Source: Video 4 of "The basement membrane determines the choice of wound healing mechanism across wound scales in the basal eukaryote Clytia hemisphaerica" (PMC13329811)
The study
The authors make wounds of different types and sizes in the single layer of large, flat epithelial cells (about 50 µm across) on top of the bell of live Clytia medusae, and film how cells respond.

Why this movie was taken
It is part of the basic description of micro-wounds, made by pressing gently on the medusa with a coverslip. This leaves holes through single cells, which often contain cell debris, and gaps between neighbouring cells; both expose the underlying basement membrane. This movie concerns a wound within a cell. No inhibitor is mentioned. Single-panel, label-free DIC (grey relief, no fluorescent marker). Images every 5 s, 57 frames, so about 4.7 min; playback 7 fps. No clock, scale bar or labels in the frames; the exact delay after wounding is not given. Frames were aligned by software, so black borders and image shifts are processing artefacts.

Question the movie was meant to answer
What happens over time to a wound inside a single cell, and to the material in it?

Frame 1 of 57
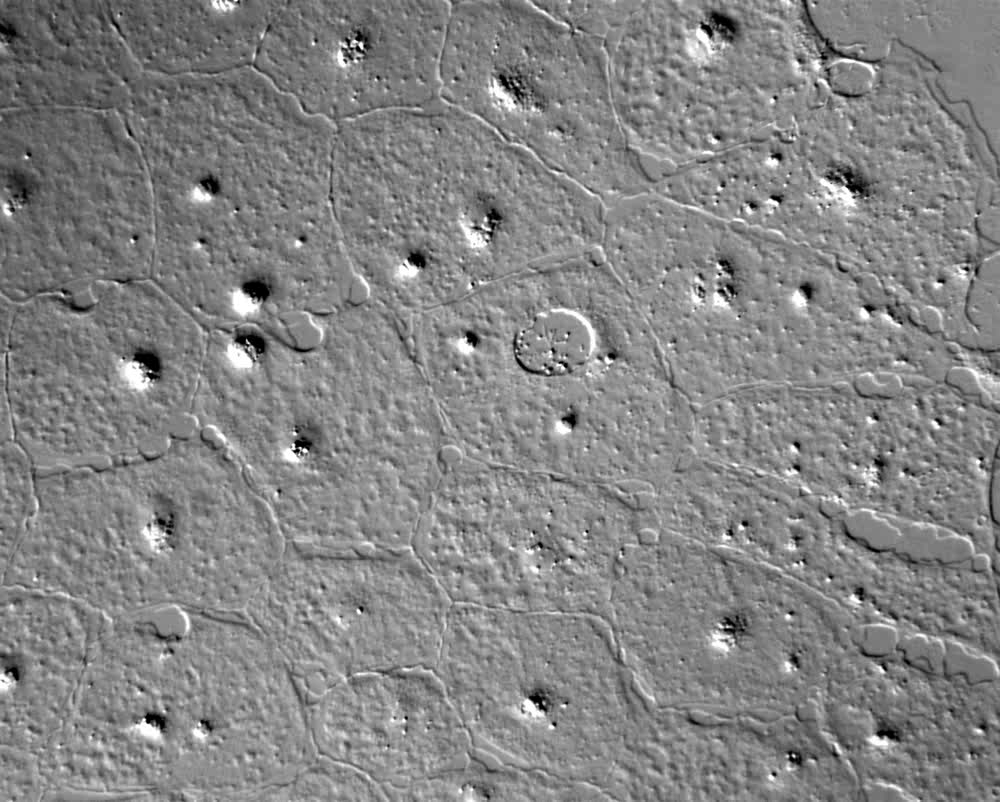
This is the exumbrella epithelium of a live Clytia medusa, a single sheet of very thin, polygonal cells joined edge to edge over a basement membrane, with the jelly-like mesoglea beneath. The sheet normally covers and seals the bell. Many cells carry a cluster of high-relief granules, probably organelles or inclusions in a thicker region around the nucleus, while the rest of each cell is a thin, finely textured lamella.

Coverslip pressure has damaged the sheet in two ways. One central cell has a nearly circular hole through its own body, almost a third of the cell's width, or about 15 µm if the cell is typical. Its smooth floor is probably exposed basement membrane, and the bead-like granules scattered on it are probably cytoplasmic debris. The rest of the cell keeps its granules and its borders, so it has not collapsed. The round, sharp rim suggests an edge under fairly even tension, though a still image cannot show whether it is advancing. Elsewhere, neighbours have separated along their borders, leaving smooth, rounded gaps, often in chains, and a larger bare area lies at one corner of the field.

The movie will test whether the punctured cell can close over its own hole, and whether the debris is expelled, covered or taken up.

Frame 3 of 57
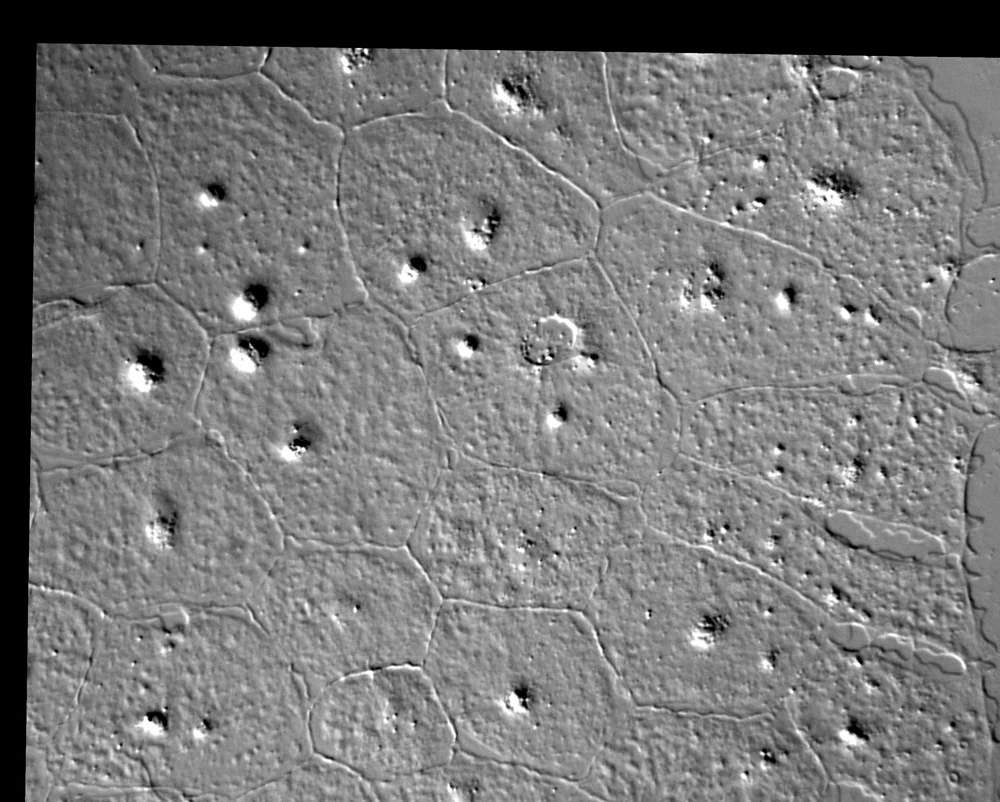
The punctured cell is already closing the hole in its own body: in about 10 s the rim has moved inward on all sides, cutting the diameter by roughly 30% and the bare area by about half. If the cell is near 50 µm wide, each edge advanced about 0.2 µm/s. That is fast but plausible for actin-driven lamellipodial crawling, known at gaps in this epithelium; contraction around the rim or elastic recoil after the pressure could contribute. The field shortens by only a few per cent along one axis, so passive relaxation of the sheet alone cannot explain it. Granules just outside the hole have moved in with the rim, so nearby cytoplasm is being drawn along, while debris is still inside, now crowded on the shrinking floor.

Neighbouring cells are resealing too: many small border gaps have become thin seams, while larger gaps and the big bare area remain open. Both wound types thus respond within seconds.

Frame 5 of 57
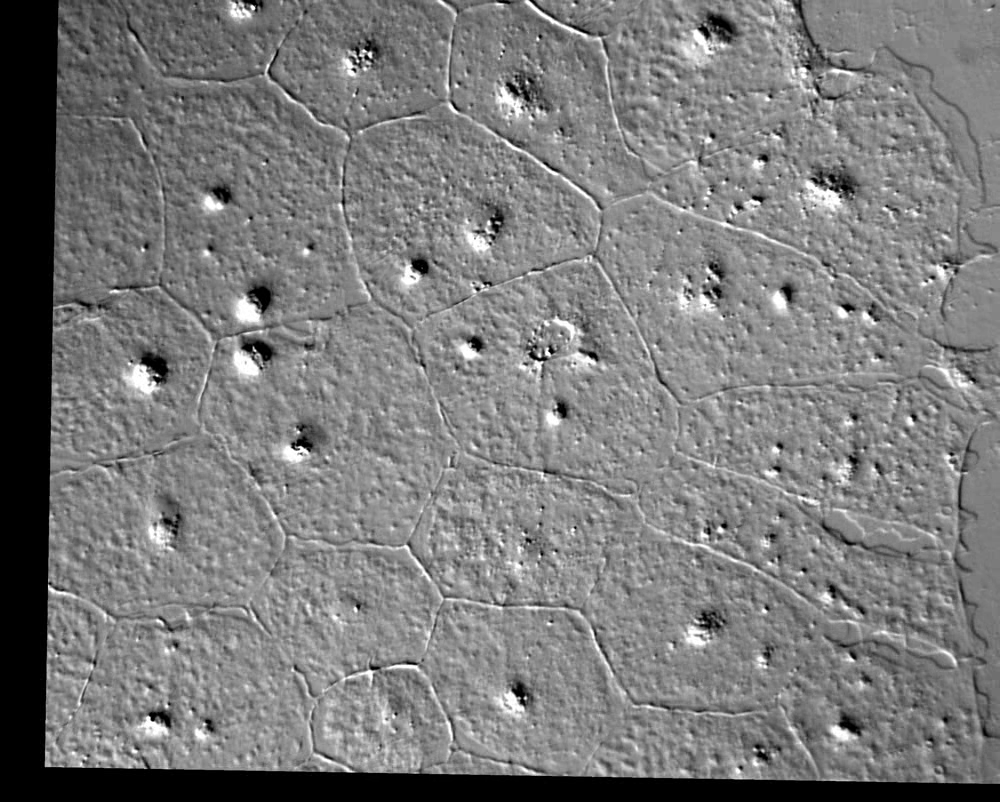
The punctured cell keeps closing its hole, but more slowly: over these 10 s the opening loses roughly another fifth of its diameter, about 0.1 µm/s per edge if the cell is near 50 µm wide, about half the earlier rate. The cell's outer borders hardly move, so local advance of the rim, rather than relaxation of the whole sheet, now explains the closure better. The rim has also lost its smooth circle and become uneven, which suits lamellipodia advancing separately better than a uniformly tightening actin ring, although DIC cannot show the actin. Debris now crowds one side of the opening, where it may locally hinder or deform the edge. A faint line running from the hole into the cell body is probably a wrinkle in the lamella as it is pulled inward.

Neighbouring cells continue to seal their borders, with small gaps narrowing to seams; the elongated gaps near the large bare area shrink but stay open.

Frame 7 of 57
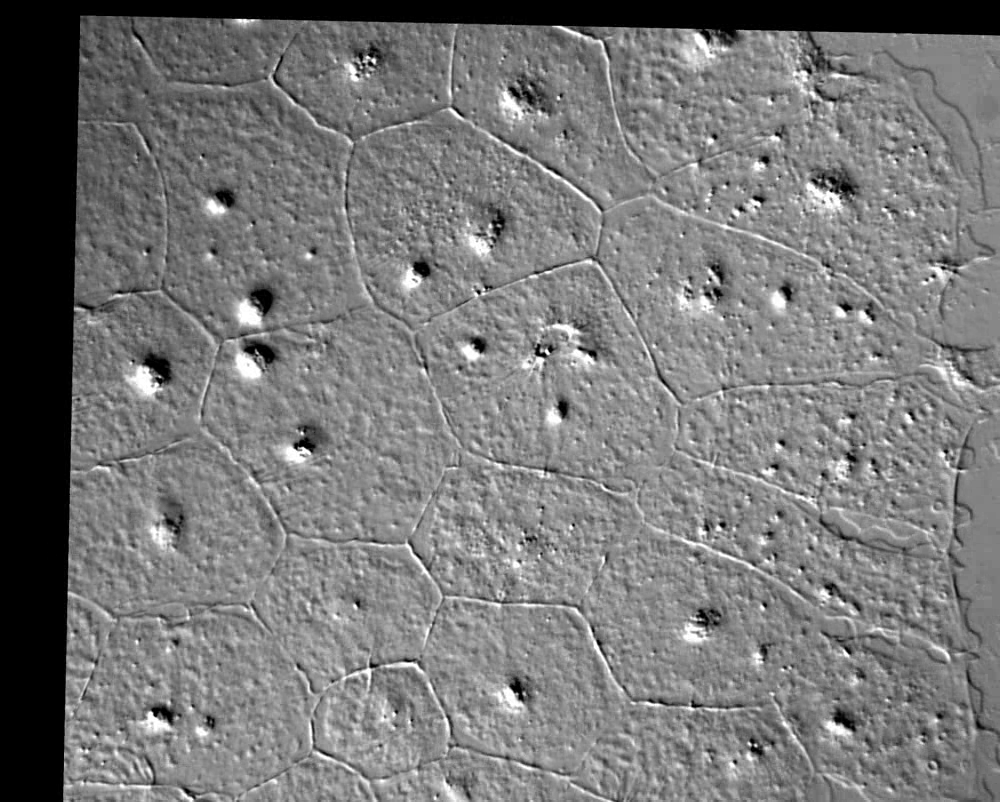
The punctured cell has nearly closed its hole, leaving a narrow crescent with debris packed against one side. As the rim converges, fine radial folds spread from the wound into the surrounding lamella, where there was mainly one line before. They show that the closing edge is drawing cell body inward and bunching it, so the cell is not simply spreading new membrane over the floor. Contraction around the rim would do this, but so would lamellipodia that grip the basement membrane and haul the cell behind them. My earlier preference for lamellipodia over a tightening ring is therefore weaker. The debris is still at the wound, neither expelled nor clearly taken up.

Faint folds also appear in a few uninjured cells, so some wrinkling probably reflects strain across the sheet. Neighbours have zipped several border gaps into single seams; the elongated gaps beside the large bare area remain open, and the cells facing it keep a scalloped edge, probably of lamellipodia.

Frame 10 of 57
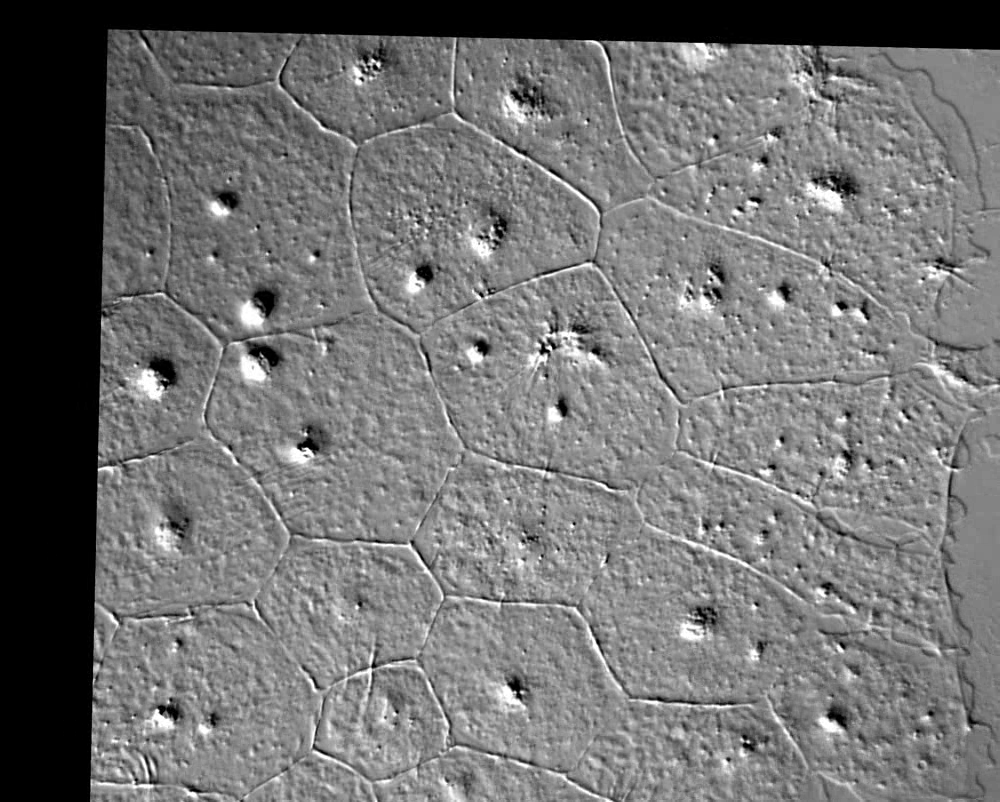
The punctured cell has now brought its rim together. The last crescent of smooth floor can no longer be made out, so the visible hole has closed within about 45 s of filming. DIC cannot show whether the membranes have fused or only meet.

In its place is a knot of granules and debris at the centre of a rosette of radial folds, more numerous and distinct than before, while the cell's outer borders barely move. The lamella is therefore gathered toward the closure point. Folds that strengthen as the hole disappears favour continuing contraction around the converged rim, probably actomyosin, though lamellipodia that have met and bunched could look similar. The debris has not been visibly expelled; whether it lies under, on or inside the cell is unclear.

Neighbours have nearly zipped another border gap into a seam, and the elongated gaps near the bare area narrow further. The large bare area stays open, with no clear advance of its edge.

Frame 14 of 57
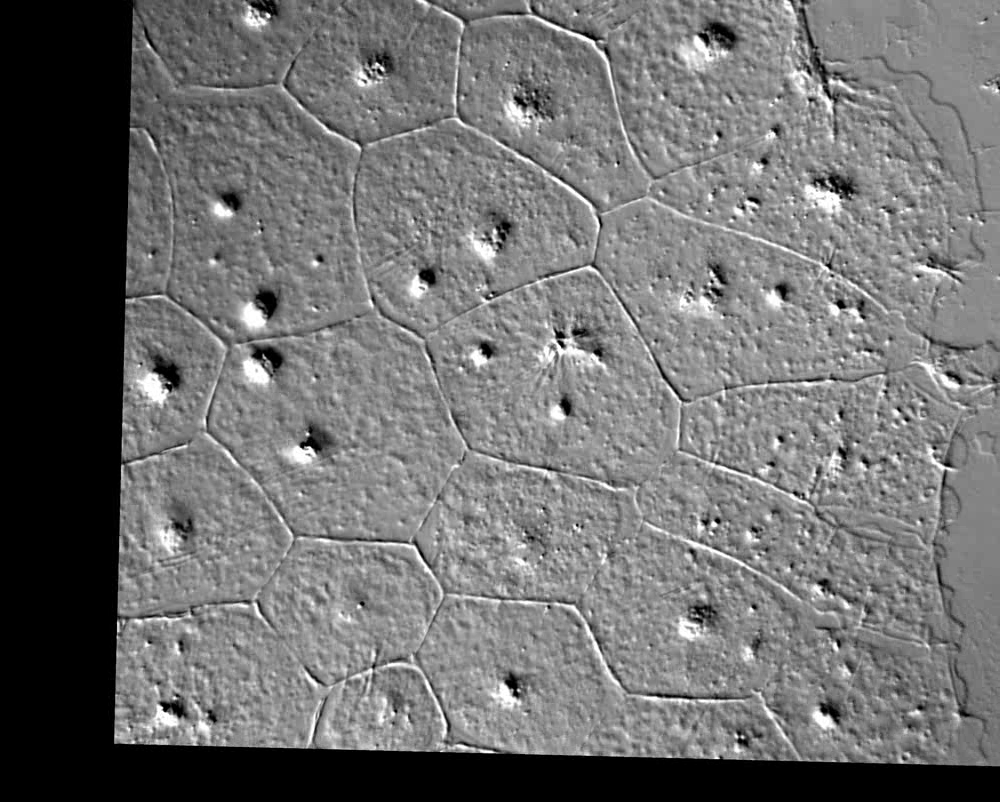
The punctured cell keeps its wound shut through these 20 s, with no reopening, so its edges are probably held by fused membrane or firm adhesion; DIC cannot tell which. The closure point remains a knot of granules with radial folds, sharpest on the side facing the nearby large inclusion. That inclusion comes no closer to the knot and the cell's outer borders barely move. Fast inward transport has therefore largely ended, and the folds now probably reflect gathered lamella that has not yet relaxed, perhaps held by residual actomyosin tension. Persistent folds alone do not show that contraction continues, so my earlier inference of ongoing contraction is weaker here. The debris is neither visibly expelled nor dispersed.

In the neighbours, resealed borders stay closed, and the elongated gap beside the large bare area narrows slightly into a creased seam. The cells facing that bare area keep their scalloped edges without clear net advance, so closing a large gap is much slower than repairing a hole within one cell.

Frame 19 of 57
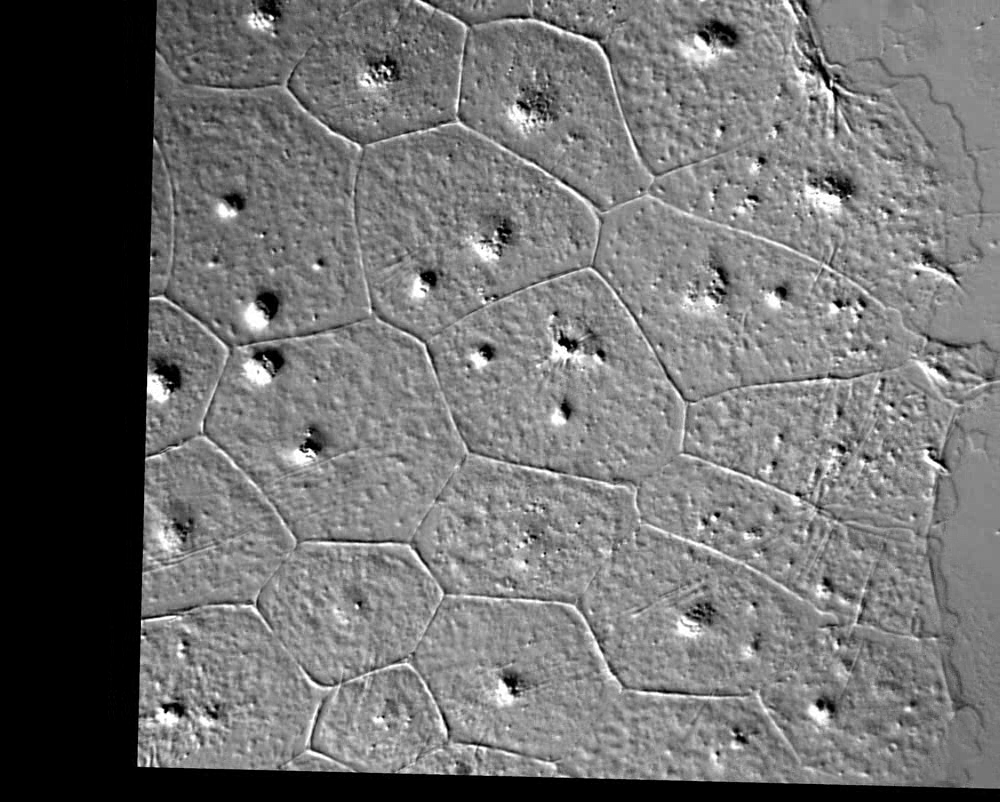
The punctured cell is relaxing around its sealed wound. Over these 25 s the radial folds shorten and fade, most clearly those that ran toward the nearby inclusion, leaving a compact knot of granules with only a few short creases. The outer borders and inclusion stay put and the hole does not reopen, so the gathered lamella is probably spreading flat again as contractile tension falls. This supports the earlier view that the folds were residual strain. The debris remains at the closure point, neither expelled nor dispersed; DIC cannot tell whether it has been taken up.

Near the large bare area, neighbours have drawn the elongated, creased gap into a thin seam. Fine parallel folds now cross these cells, roughly perpendicular to the seam, suggesting tension across it as the edges are pulled together. Folds also gather into a star at one corner of the wound margin, probably a local contraction. Elsewhere, older folds across a small cell's border fade, so strain comes and goes within tens of seconds. The bare area shows no clear closure.

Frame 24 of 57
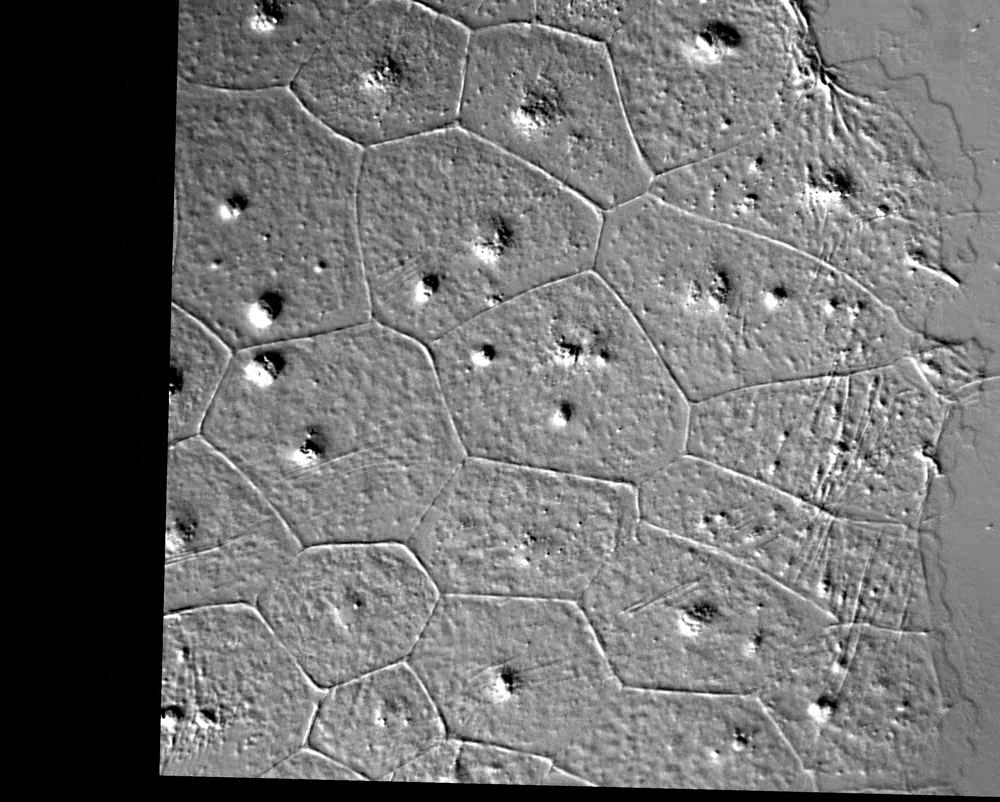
The punctured cell continues to relax around its sealed wound. The last radial creases have nearly gone, and the tight knot has loosened into a broader cluster of granules that still stands in strong relief, while the cell's borders and inclusions stay put. The gathered lamella is probably spreading back out as tension falls, and the repair holds without it. The debris stays at the closure site; its granules cannot yet be told from cytoplasm drawn in with the rim.

Strain meanwhile builds in the cells facing the large bare area. Their folds lengthen, multiply and line up across several cell borders, roughly parallel to the wound margin, and the star at its corner sends longer creases into the sheet. These cells are probably contracting along the margin, although compression toward the sheet could fold them the same way. The folds lie well behind the edge, which argues against a cable at the rim alone. The thicker cell edge even draws back slightly in places, so this contraction is not yet closing the gap.

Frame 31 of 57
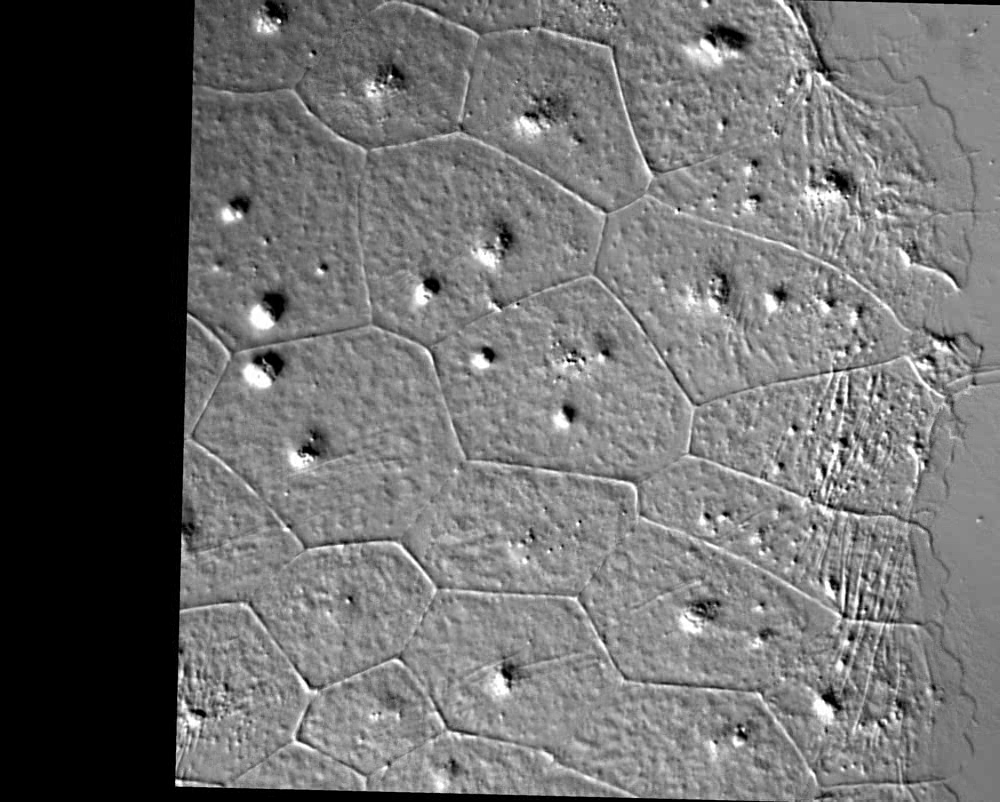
The punctured cell has flattened almost to its resting form, but the material at its repair site has not simply blended back in. Over these 35 s the knot loses about a quarter of its relief and no radial creases remain, while a tight group of round, high-contrast beads stands out at the closure point, resembling the debris seen earlier on the wound floor. The beads are probably debris gathered by the closing rim and lying on, or pushed up onto, the cell surface; DIC does not show how deep they lie. They have barely moved from the site, and the seal holds. Away from the bare area, faint folds in uninjured cells also fade, so the sheet's interior is losing strain.

The cells facing the bare area do the opposite. Their folds sharpen into closely spaced, parallel bundles crossing shared borders, the star at the wound corner opens into a fan of creases, and fine folds appear farther back. Contraction here is probably sustained and mechanically coupled between neighbours. Their thicker edge draws back slightly while the thin scalloped margin beyond it barely moves, exposing a wider thin fringe. That suggests lamellipodia stay attached to the basement membrane while the cell body contracts behind them; the large gap is still not closing.

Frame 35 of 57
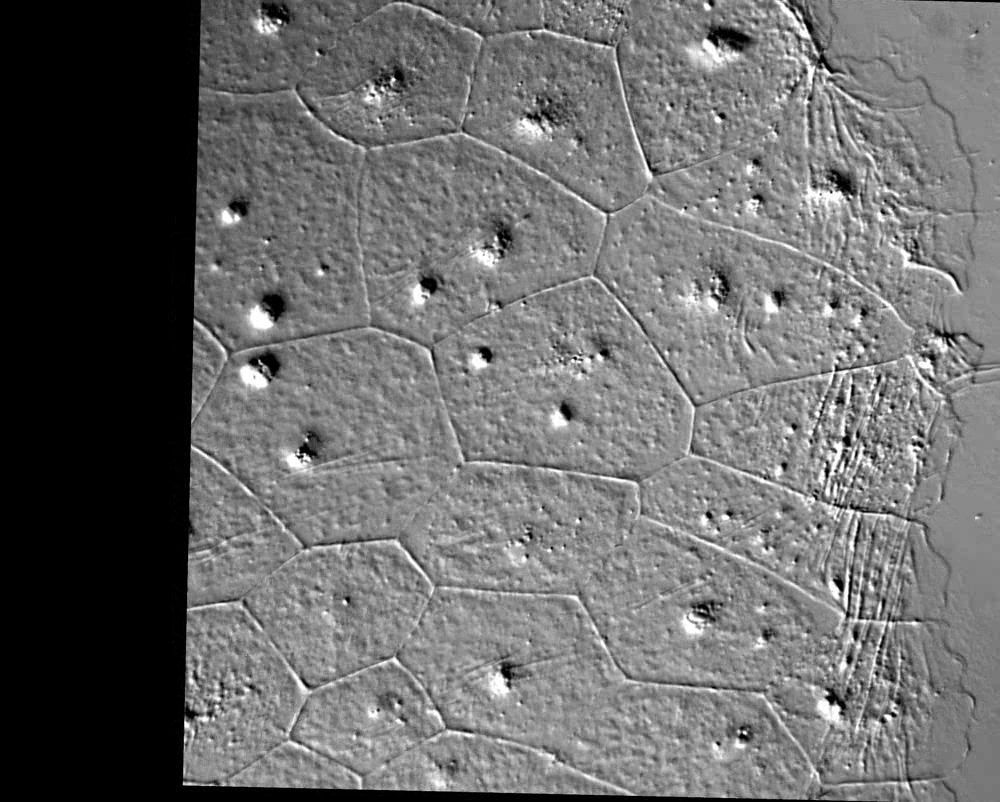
Strain is spreading back into the interior of the sheet, so my earlier reading that the interior was losing strain was premature. Over these 20 s, fine folds return or lengthen in several uninjured cells: one beside a granule cluster now reaches almost to its cell border, and new ones cross cells far from the bare area. They run mostly toward the wound margin rather than along it, which suggests tension in that direction, although compression across the folds would look the same. Marginal cells probably transmit pull through their junctions, but separate, intermittent contractions are possible.

The cells facing the bare area stay strongly folded, and the fan at its corner sharpens, with curved creases reaching the thin fringe. The scalloped edge changes shape locally without clear net advance.

The punctured cell remains sealed, without a renewed rosette of folds, so its repair seems to withstand the strain around it. The beads at the closure point begin to leave as a group: they shift about 2 µm toward the large bare area (if the cell is about 50 µm wide), while the cell's own inclusions stay put. Movement of the beads alone suggests that they are loosening from the cell rather than being carried by stretch of the lamella, though transport inside the cell is not excluded.

